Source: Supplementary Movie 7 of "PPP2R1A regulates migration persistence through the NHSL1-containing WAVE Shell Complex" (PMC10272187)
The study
The authors look for proteins that control how persistently cells migrate, working on the RAC1-WAVE-Arp2/3 pathway that builds branched actin in lamellipodia. One protein they study is PPP2R1A, a scaffold subunit of the phosphatase PP2A.

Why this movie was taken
To examine the dynamics of PPP2R1A by fluorescence recovery after photobleaching (FRAP). A B16-F1 cell (mouse melanoma line, chosen for its prominent lamellipodia) was transiently transfected with GFP-PPP2R1A; grey level shows the GFP signal. Single panel, spinning-disk confocal, 100x objective. The red outline marks the area of lamellipodium bleached for 1.2 s at time 0; during bleaching only that area is illuminated, so the rest of the picture goes dark for technical reasons. The yellow rectangle marks the region used to build kymographs. The FRAP experiments were done in extending lamellipodia, so the bleached zone can move. The printed clock runs from -3.2 s to 10.6 s, about 0.2 s per frame. Scale bar 10 µm.

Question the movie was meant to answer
What happens to the GFP-PPP2R1A signal in the bleached area over time, and does it differ between the lamellipodium edge and the rest of its width?

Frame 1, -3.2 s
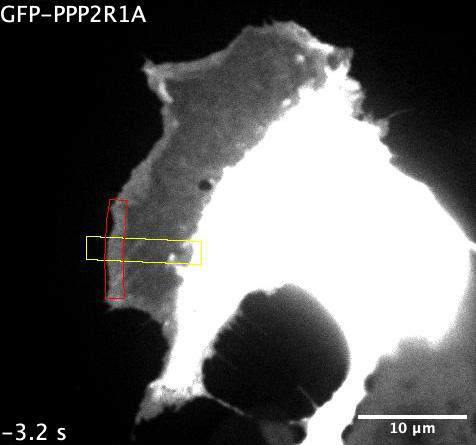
The cell is a B16-F1 melanoma cell spreading a thin, flat protrusion from a thick cell body. At the front of such protrusions, RAC1 activates the WAVE complex at the membrane, and WAVE switches on Arp2/3. Branched actin then assembles at the tip, pushing the membrane forward while the older network moves rearward and is taken apart. PPP2R1A is the scaffold on which PP2A's catalytic and regulatory subunits assemble.

Before bleaching, GFP-PPP2R1A fills the cytoplasm. It saturates the image over the cell body, where depth and a large soluble pool probably add up, and is dim in the flat region ahead of it. Along the front it rises again, to roughly 1.6 times that flat region, in a band just over 1 µm wide that the bleach area covers. This suggests enrichment in the lamellipodium, although without a volume marker greater thickness could contribute. The brightest folds at the upper corner are probably ruffles. Within the band I see no clearly sharper line at the membrane itself.

Bleaching will test how PPP2R1A is held there. Free or briefly bound molecules should refill the band within seconds, mainly from the cytoplasm behind. Stable attachment to actin would leave a dark strip drifting rearward, and incorporation at the tip would restore the edge first.

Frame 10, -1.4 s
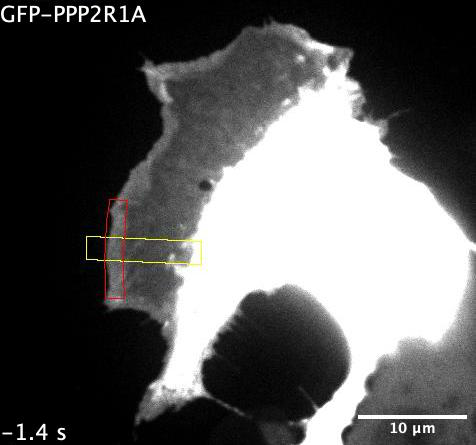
The lamellipodium holds its GFP-PPP2R1A distribution essentially steady over these 1.8 s: the front band keeps its width and its contrast with the dimmer flat region behind, and I see no obvious fading from imaging. That gives a usable baseline for the bleach, but it does not reveal how mobile the protein is. A band of molecules exchanging rapidly with the cytoplasm, with arrivals balancing departures, would look the same as one made of firmly bound molecules.

Any advance of the front inside the bleach area is at the limit of what can be seen. This is expected even if actin assembly is pushing the membrane, because B16-F1 lamellipodia typically advance a few micrometres per minute, or roughly a tenth of a micrometre in this time. The small changes in the folds at the upper corner probably reflect continuing ruffling. Because the band outlasts these movements, a passing fold is a less likely explanation for it, though a steadily thicker edge remains possible.

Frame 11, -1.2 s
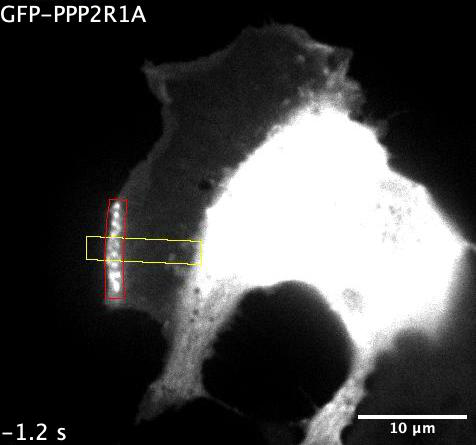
The bleaching laser has just begun striking the GFP-PPP2R1A at the lamellipodium front. The bright beads inside the outlined area are GFP excited where the beam dwells, not PPP2R1A gathering into clusters. The rest of the cell dims evenly because its illumination is being cut, so no protein has been lost there.

Bleaching destroys GFP's fluorescence but presumably leaves PPP2R1A in place and still exchanging. A freely diffusing protein of this size could cross the bleached strip, about 1.4 µm wide, in a few tenths of a second, so over the 1.2 s pulse bleached molecules would escape and fresh ones be bleached in turn. A mobile pool should therefore also dim the cytoplasm just behind the band, whereas a bound pool would leave a sharp-edged dark strip.

The lower exposure brings the arm beneath the cell body out of saturation. PPP2R1A fills it diffusely around small dark holes, probably vesicles that exclude it, which fits a large soluble reservoir.

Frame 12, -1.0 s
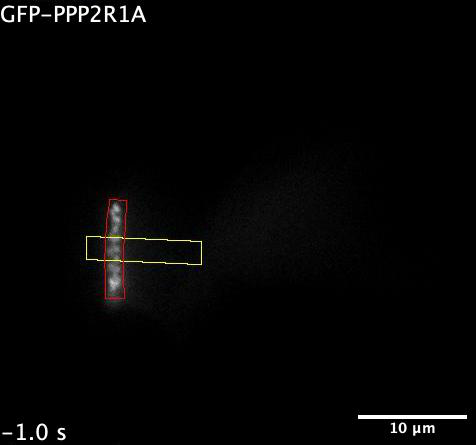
GFP-PPP2R1A at the lamellipodium front is now being bleached, with only the outlined strip illuminated. Its emission is weaker and less sharply beaded than 0.2 s ago, as expected if fluorophores are being destroyed, although the loss of the imaging light that contributed to the previous frame could also lower it. The strip still glows, so some fluorescent PPP2R1A remains there. These molecules may simply not have been bleached yet, or they may be fresh ones diffusing in from the cytoplasm behind. This frame cannot separate the two.

The cell body has gone dark because it is unlit, not because it has lost PPP2R1A. A very faint haze over it probably comes from stray light exciting its large pool. That reservoir should be nearly intact and available to resupply the front. Membrane movement and any dimming just behind the strip cannot be judged until normal illumination returns.

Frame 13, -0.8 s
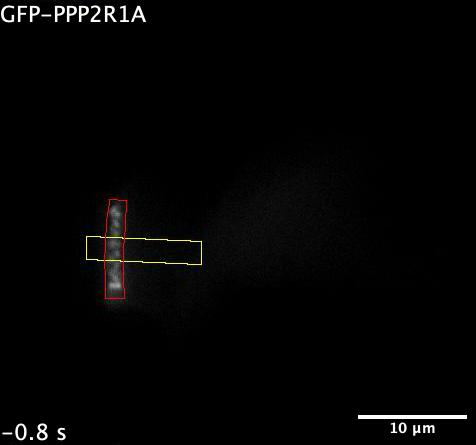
GFP-PPP2R1A in the lamellipodium strip keeps losing fluorescence: its glow is clearly weaker than 0.2 s ago along most of the length. Both frames were taken under bleaching light alone, so the loss of imaging light no longer explains the drop, and photobleaching is the likely cause. The one brighter patch, near the lower end, probably marks where the beam dwelt during this exposure rather than a local cluster of PPP2R1A.

The front is still not dark about 0.4 s into the pulse. If PPP2R1A is mobile, unbleached molecules from the cytoplasm behind should be entering while bleached ones leave, which would slow the decline. Incomplete bleaching of a bound pool would look the same, so the residual signal does not yet favour either. The faint haze over the cell body is essentially unchanged, giving no sign that the main reservoir is being depleted.

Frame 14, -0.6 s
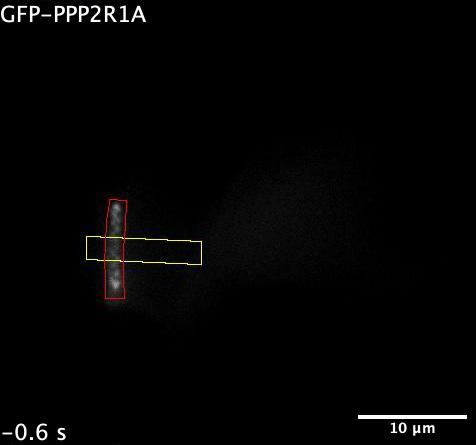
GFP-PPP2R1A at the lamellipodium front is still fluorescing about 0.6 s into the pulse, and its overall glow has dropped by roughly 15% in this last 0.2 s, compared with about a quarter in the interval before. The loss may therefore be starting to slow, as expected if PPP2R1A entering from the unlit cytoplasm partly offsets bleaching. Beam-dwell flicker could account for that difference, however, and a bound pool that bleaches ever more slowly could look similar.

The middle of the strip is now dimmer than its two ends. The ends border unbleached lamellipodium as well as the cytoplasm behind, so mobile PPP2R1A could reach them from an extra side. Uneven scanning could equally produce this pattern, since the bright patches have shifted between exposures, so I would not infer local binding from it. The stray-light haze over the cell body is about the same, still with no sign of depletion there.

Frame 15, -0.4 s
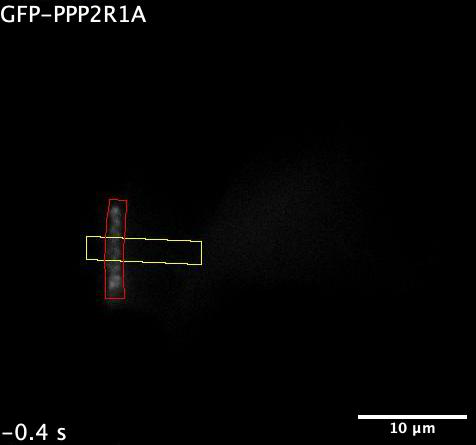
GFP-PPP2R1A in the lamellipodium strip is still losing fluorescence about 0.8 s into the pulse: its overall glow falls by about another fifth, mostly at the two ends, while the middle, already weak, changes little. Bleaching still outpaces any resupply, and the loss is not yet levelling off.

The bright-ends, dim-middle pattern has now lasted through two exposures, so a one-frame flicker is a less likely cause. It fits mobile PPP2R1A entering the ends from the neighbouring unbleached lamellipodium, but a fixed unevenness in the scan or more protein at the ends to begin with would also produce it. Across the strip's narrow width, I cannot distinguish the membrane edge from the rear, so there is no sign yet of separate behaviour at the tip. The stray-light haze over the cell body is unchanged, consistent with a largely intact reservoir.

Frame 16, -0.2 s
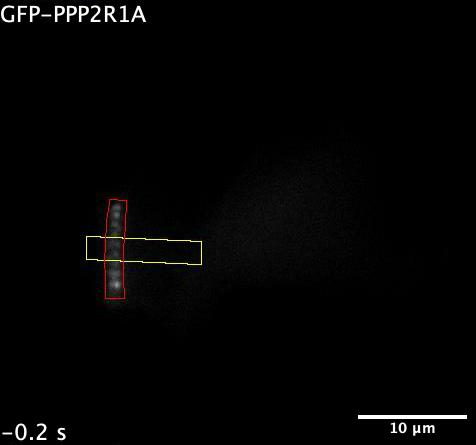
GFP-PPP2R1A at the lamellipodium front is close to a steady glow about 1.0 s into the pulse: any loss since the last frame is no larger than the beam-dwell flicker. Fluorophore destruction may now be nearly matched by PPP2R1A diffusing in from the unlit cytoplasm, since a fully exposed, immobile pool would be expected to keep fading. A bound fraction that bleaches slowly, or background excited by the intense beam, could still leave this residue, so the balance is only a probable reading.

The dim middle and brighter ends have persisted through another exposure, although the individual beads have shifted again. The pattern therefore belongs to the strip rather than to single beam passes, but entry at the ends and uneven scanning remain equally possible. The cell-body haze is essentially unchanged. How deeply the front was depleted, and whether the cytoplasm behind it dimmed too, will show only under normal illumination.

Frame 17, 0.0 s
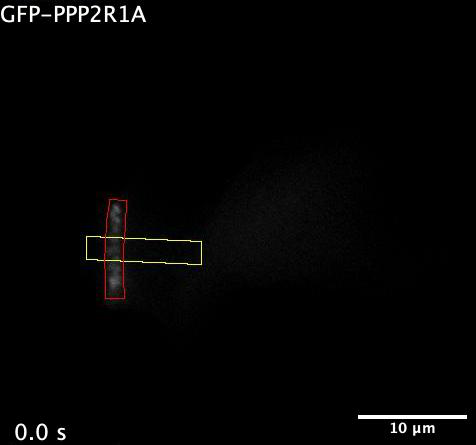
GFP-PPP2R1A at the lamellipodium front glows about a tenth more weakly than 0.2 s ago as the pulse nears its end, about 1.2 s after it began. The fall is seen in the middle and the lower end of the strip, with little change at the upper end, and is only slightly larger than beam-dwell flicker. Over the past second under bleaching light the glow has fallen to less than half, with smaller losses later on. That slowing fits resupply from the unlit cytoplasm partly offsetting bleaching, but a slowly bleaching bound fraction or beam-excited background could also slow the decline, and a full balance is not shown.

The ends are still brighter than the middle, with no new evidence on whether PPP2R1A enters there or the scan is uneven. The cell-body haze is unchanged, so the main reservoir still shows no depletion.

If bleached PPP2R1A has been exchanging during the pulse, the deficit should spread beyond the strip into cytoplasm and lamellipodium that the beam did not light. If most of it is bound, the dark strip should be sharply bounded and persist.

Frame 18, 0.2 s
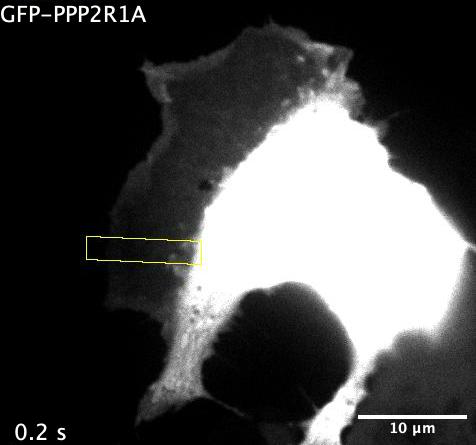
The bleach has removed most of the GFP-PPP2R1A signal from this stretch of lamellipodium. Imaging light is only about half restored, as the never-bleached neighbouring cell shows; scaled to that cell, the band holds roughly 30% of its earlier signal and no longer stands out from the cytoplasm behind it. The membrane is still faintly outlined, so the cell has not withdrawn its edge.

The deficit has no sharp border. Scaled the same way, the cytoplasm 2 to 3 µm behind the membrane has lost about half its signal, and the front about 2 µm beyond the end of the strip has lost about a third, whereas the front some 5 µm away keeps its full band. Thin cytoplasm is not the explanation, because these places were brighter before the pulse. Some bleaching light did reach the cytoplasm just behind the strip, but almost none was visible 2 µm along the front, so PPP2R1A probably exchanged across the borders during the pulse, exporting bleached molecules and importing fresh ones.

A loss this deep despite exchange means that bleaching outran resupply in the strip. The saturated cell body shows that a large reservoir remains but hides any small loss. The faint edge is barely brighter than the zone behind it, so I cannot call it early recovery at the tip.

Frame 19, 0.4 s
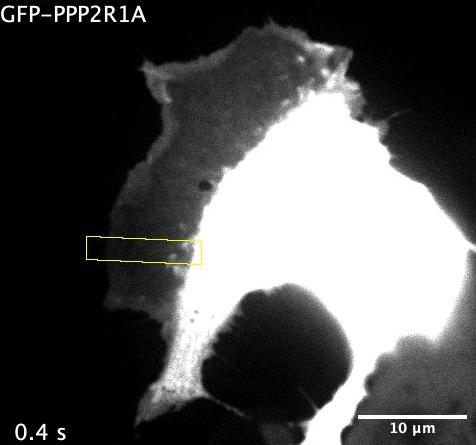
GFP-PPP2R1A in the bleached lamellipodium remains strongly depleted, and none of its brightening counts as recovery. The whole cell gained signal in this 0.2 s, including the arm beneath the body, and so did the neighbouring cell, which was never bleached: imaging light has risen from about half to three quarters. Scaled to that neighbour, the bleached band is still at about 30% of its earlier signal.

The contrast within the cell persists. The front several micrometres further up keeps its enriched band, the front just beyond the strip is partly dimmed, and the bleached front has only a faint edge. The cytoplasm behind it also remains darker than before the pulse, for a few micrometres and without a sharp boundary, which fits mobile PPP2R1A sharing the loss across the borders. The edge shows no clear lead over the rest of the strip.

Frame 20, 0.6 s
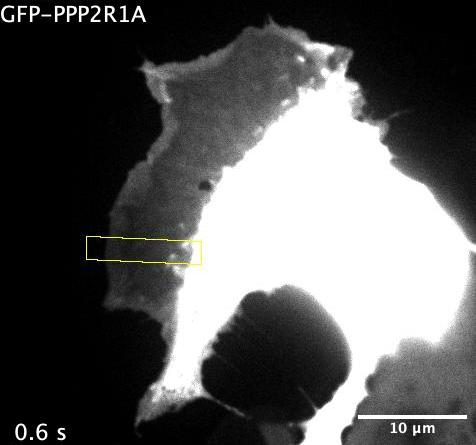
GFP-PPP2R1A is already re-accumulating in the bleached lamellipodium. Imaging light is now fully back, since the never-bleached neighbour has returned to its earlier brightness; scaled to it, the bleached band has risen from about 30% to about 37% of its pre-bleach signal in 0.2 s. The band is now slightly brighter than the cytoplasm 2 to 3 µm behind the membrane, whereas at 0.4 s it was no brighter. More light would scale band and cytoplasm together, so this change of ratio supports real recovery, though the step is small.

Such early return would fit PPP2R1A diffusing in from behind and rebinding sites that survived the bleach, or simply refilling a thicker edge. Actin assembly at the tip is too slow to rebuild a band this wide in under a second. The band appears across its width, with no clear lead at the membrane. It remains far dimmer than the distant unbleached front, and the cytoplasm behind is still at about half its earlier level, consistent with a shared, unfilled deficit.

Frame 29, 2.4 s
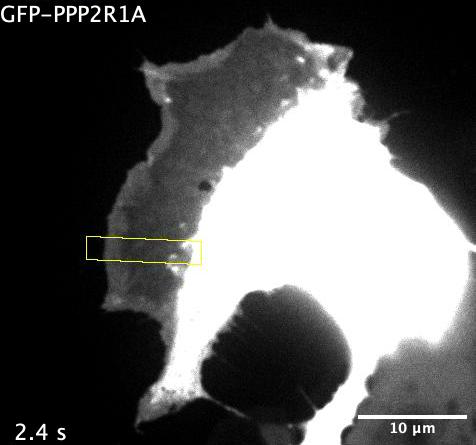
GFP-PPP2R1A is refilling the bleached lamellipodium within about two seconds. The band strengthens progressively from about 37% of its pre-bleach signal at 0.6 s to about 65% at 2.4 s and now stands clearly above the cytoplasm behind it, while the neighbouring cell and the front several micrometres further up stay level. Changing illumination therefore does not explain the gain. The partly dimmed front just beyond the strip brightens too, so the whole shared deficit is filling.

The band returns across its whole width at about the same time, with no lead at the membrane and no dark strip moving rearward. It is nearly even from front to rear, whereas before the bleach it was brightest in its front part. The front has advanced only about 0.1 to 0.2 µm since 0.6 s, so new actin at the tip cannot have rebuilt it. PPP2R1A more probably diffuses in from the cytoplasm and exchanges throughout the network.

Free diffusion across so narrow a strip should be faster still. The delay could reflect brief binding, or the time needed to refill the depleted cytoplasm behind, which is also brightening. Recovery is incomplete, and a thicker edge could still contribute to the enrichment.

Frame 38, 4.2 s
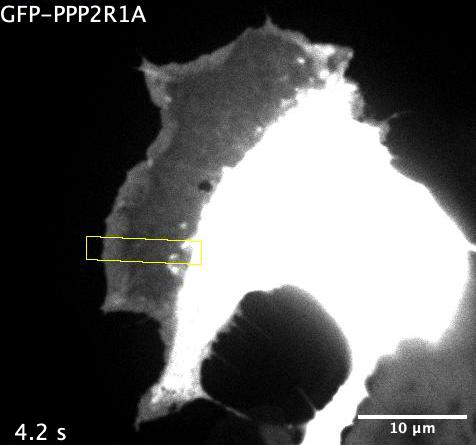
GFP-PPP2R1A keeps returning to the bleached lamellipodium, but more slowly: the band rises from about 65% to about 75% of its pre-bleach signal over these 1.8 s, less than half the gain of the previous interval. It is approaching the unbleached front further up but has not reached it, and the unbleached neighbour does not brighten, so illumination is not the cause. The cytoplasm behind has regained a little over four fifths of its earlier level. This parallel refilling fits PPP2R1A diffusing in from the large reservoir, with the slow tail probably set by spreading across several micrometres of thin cytoplasm. A fraction that exchanges more slowly with the network could contribute.

The front has crept forward by roughly 0.1 µm, consistent with continued actin assembly at the tip. That new strip is far narrower than the recovered band, and recovery still shows no lead at the membrane and no dark zone moving rearward; the band remains nearly even across its width. Exchange throughout the lamellipodium therefore remains more likely than incorporation at the tip.

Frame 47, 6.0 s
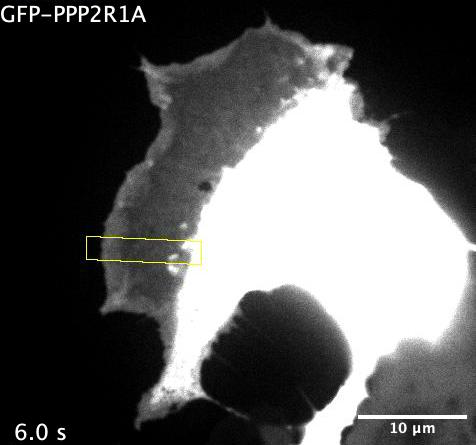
GFP-PPP2R1A recovery begins to differ across the bleached lamellipodium. The rear of the band has almost levelled off, while the front 0.8 µm keeps gaining slowly and reaches about 80 to 85% of its pre-bleach signal. The gain is small between frames but steady, and the never-bleached neighbour is fading slightly over the same time, so imaging loss is hiding part of it. Most of the PPP2R1A here therefore exchanges within a few seconds, but the part nearest the membrane has not yet reached balance. A slower-exchanging fraction there could explain this, as could continued refilling of a front that was more enriched to begin with, or thickening of the advancing edge.

The membrane has advanced by about another 0.1 to 0.2 µm in the middle of this stretch. The recovered band is nearer 1.5 to 2 µm wide than the narrower band before the bleach. Protein locked onto rearward-moving actin would be expected to leave a dark strip displaced from the tip, and I still see none, nor a sharp bright line at the membrane.

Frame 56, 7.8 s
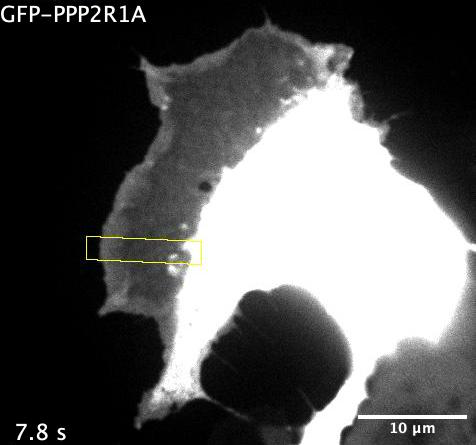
GFP-PPP2R1A keeps accumulating in the front part of the once-bleached lamellipodium. The front 0.8 µm reaches nearly 90% of its pre-bleach signal and is now about 20% brighter than the rear of the band, having been only about 10% brighter at 4.2 s; the rear stays level. The never-bleached neighbour fades a little and the distant front holds steady, so this is a local gain. The cell meanwhile pushes the middle of this stretch forward by another 0.15 to 0.2 µm, and its two ends hardly at all. Protrusion, presumably driven by actin assembly at the tip, has therefore continued after the bleach.

PPP2R1A enters the new lamellipodium as it forms, as a broad brighter zone rather than a sharp line where WAVE is known to act. The front of the band was also its brightest part before the bleach, so the cell is restoring its earlier distribution, with the zone near the membrane lagging. Slower exchange there, or loading of PPP2R1A as new network is made, could produce this lag; thickening of the advancing edge would look similar. Reversible exchange throughout the network still accounts for most of the return.

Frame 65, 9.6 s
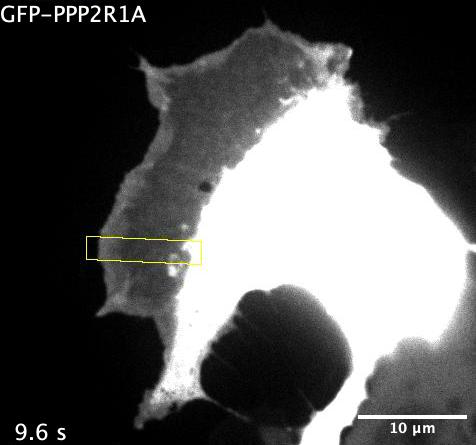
GFP-PPP2R1A continues to rise slowly in the front part of the recovered lamellipodium, now a little over 90% of its pre-bleach signal, while the rear of the band stays level. The cell keeps protruding, by about 0.1 to 0.15 µm in the middle of this stretch, and the pointed lower corner extends slightly more. The newly formed margin lies inside the brighter zone, which is now over 20% brighter than the rear of the band, but still without a sharp line at the membrane.

In other B16-F1 FRAP work, monomeric actin refills a bleached lamellipodium within 6 s, whereas filamentous actin is renewed only from the tip (PMC2652108). Most PPP2R1A came back across the whole width too early for tip renewal, so it is probably not built into the network like actin. The late brightening toward the tip leaves room for a smaller, slower fraction near the membrane, bound there or loaded with new network. The old front-weighted profile simply being restored, or the protruding edge thickening, would look similar without a volume marker. Towards the lower end of the stretch, a bright streak at the rear of the band has drifted slowly rearward; it is probably a fold or bundle carried by the network.

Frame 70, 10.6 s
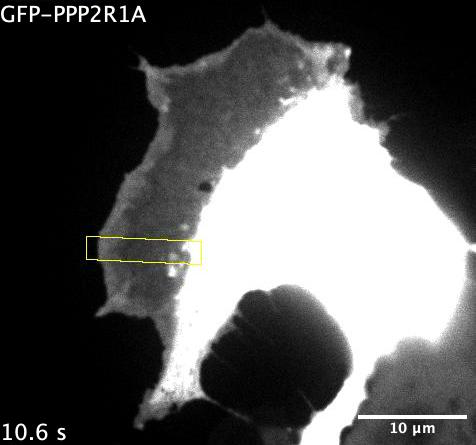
GFP-PPP2R1A edges up a little further in the front part of the lamellipodium over this last second, close to its pre-bleach level once fading of the never-bleached neighbour is allowed for. The rear of the band does not change. Any further advance of the membrane is about 0.1 µm at most. The front 0.8 µm is now about a quarter brighter than the rear of the band, with neither a sharp line at the tip nor a clear dark zone moving rearward.

Over the whole recording, about half of the lost signal returned by 2.4 s, evenly across the band. The rear then levelled within roughly 4 to 6 s, while the zone nearest the membrane kept rising to the end. PPP2R1A therefore probably exchanges quickly between the cytoplasm and sites throughout the lamellipodium, which would let PP2A reach the actin machinery without being built into the network. A slower component near the membrane is likely, but whether it reflects tighter binding there, loading with new network or a thickening edge cannot be told from one cell without a volume marker.

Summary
The B16-F1 cell protrudes a thin lamellipodium, a process in which RAC1, WAVE and Arp2/3 are known to build branched actin at the tip. Before the bleach, GFP-PPP2R1A was abundant in the cell body, sparse in the flat region ahead of it and higher again in a band just over 1 µm wide along the front. Bleaching, from -1.2 to 0 s, cut that band to about 30% and also dimmed the cytoplasm behind it and the adjoining front. Imaging light was only partly restored at 0.2 and 0.4 s and full by 0.6 s, when recovery had begun. Scaled to a never-bleached neighbour, the front of the band regained about 65% of its earlier signal by 2.4 s, 75% by 4.2 s, just over 80% by 6 s and nearly all by 10.6 s. Meanwhile the membrane advanced by about 0.3 to 0.7 µm, and PPP2R1A filled the new margin too. Tip assembly at this pace could not have rebuilt the band by 2.4 s. Most PPP2R1A therefore probably diffuses in from the cytoplasm and binds briefly throughout the lamellipodium, though refilling of a thicker edge remains possible.

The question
The signal in the bleached area is largely lost, begins to return by 0.6 s, has regained about half of the loss by 2.4 s and comes close to its earlier level by 10.6 s. The edge does not recover first: until about 4 s the band returns evenly across its width. After that the two parts differ. The rear of the band (0.9 to 1.4 µm behind the membrane) levels off, with a half-time of roughly 1 to 1.5 s, whereas the front 0.8 µm keeps rising to the end, with a half-time of roughly 2 to 3 s, until it is about a quarter brighter than the rear. A distant unbleached front stayed nearly level over those last seconds, so the gain is local. It restores a front-weighted profile like that before the bleach. Slower exchange near the membrane is the simplest reading; loading of PPP2R1A into new network, or thickening of the advancing edge, could also contribute. More cells and a volume marker are needed, and a small immobile fraction cannot be excluded.

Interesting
The deficit spread well beyond the bleached strip. At 0.2 s the cytoplasm 2 to 3 µm behind the membrane had lost about half its signal and the front 2 µm beyond the strip about a third, though almost no bleaching light was visible at that distance along the front. Lamellipodium and thin cytoplasm probably share one mobile pool, so delivery as well as unbinding could set the early recovery time. I am fairly confident; beam spread may contribute behind the strip. Bleaching strips of different widths, with free GFP as control, would test this.

Bright GFP-PPP2R1A spots lie where the flat region meets the cell body, and some behind the bleached front grew brighter from 0.6 to 10.6 s. They could be ruffle remnants, macropinosomes or vesicles carrying PP2A. Confidence is low, since local thickness may explain them. Dextran uptake and a membrane marker would help.

The lower corner of the front extended into a point by about 1 µm after the bleach, and near it a bright streak at the rear of the band drifted about 0.3 µm rearward in 8 s. The corner may be an adhesion-anchored or bundled-actin site, and the streak a fold or bundle carried by retrograde flow. Both movements are measurable, their causes guesses. Imaging actin with paxillin or fascin would test them.

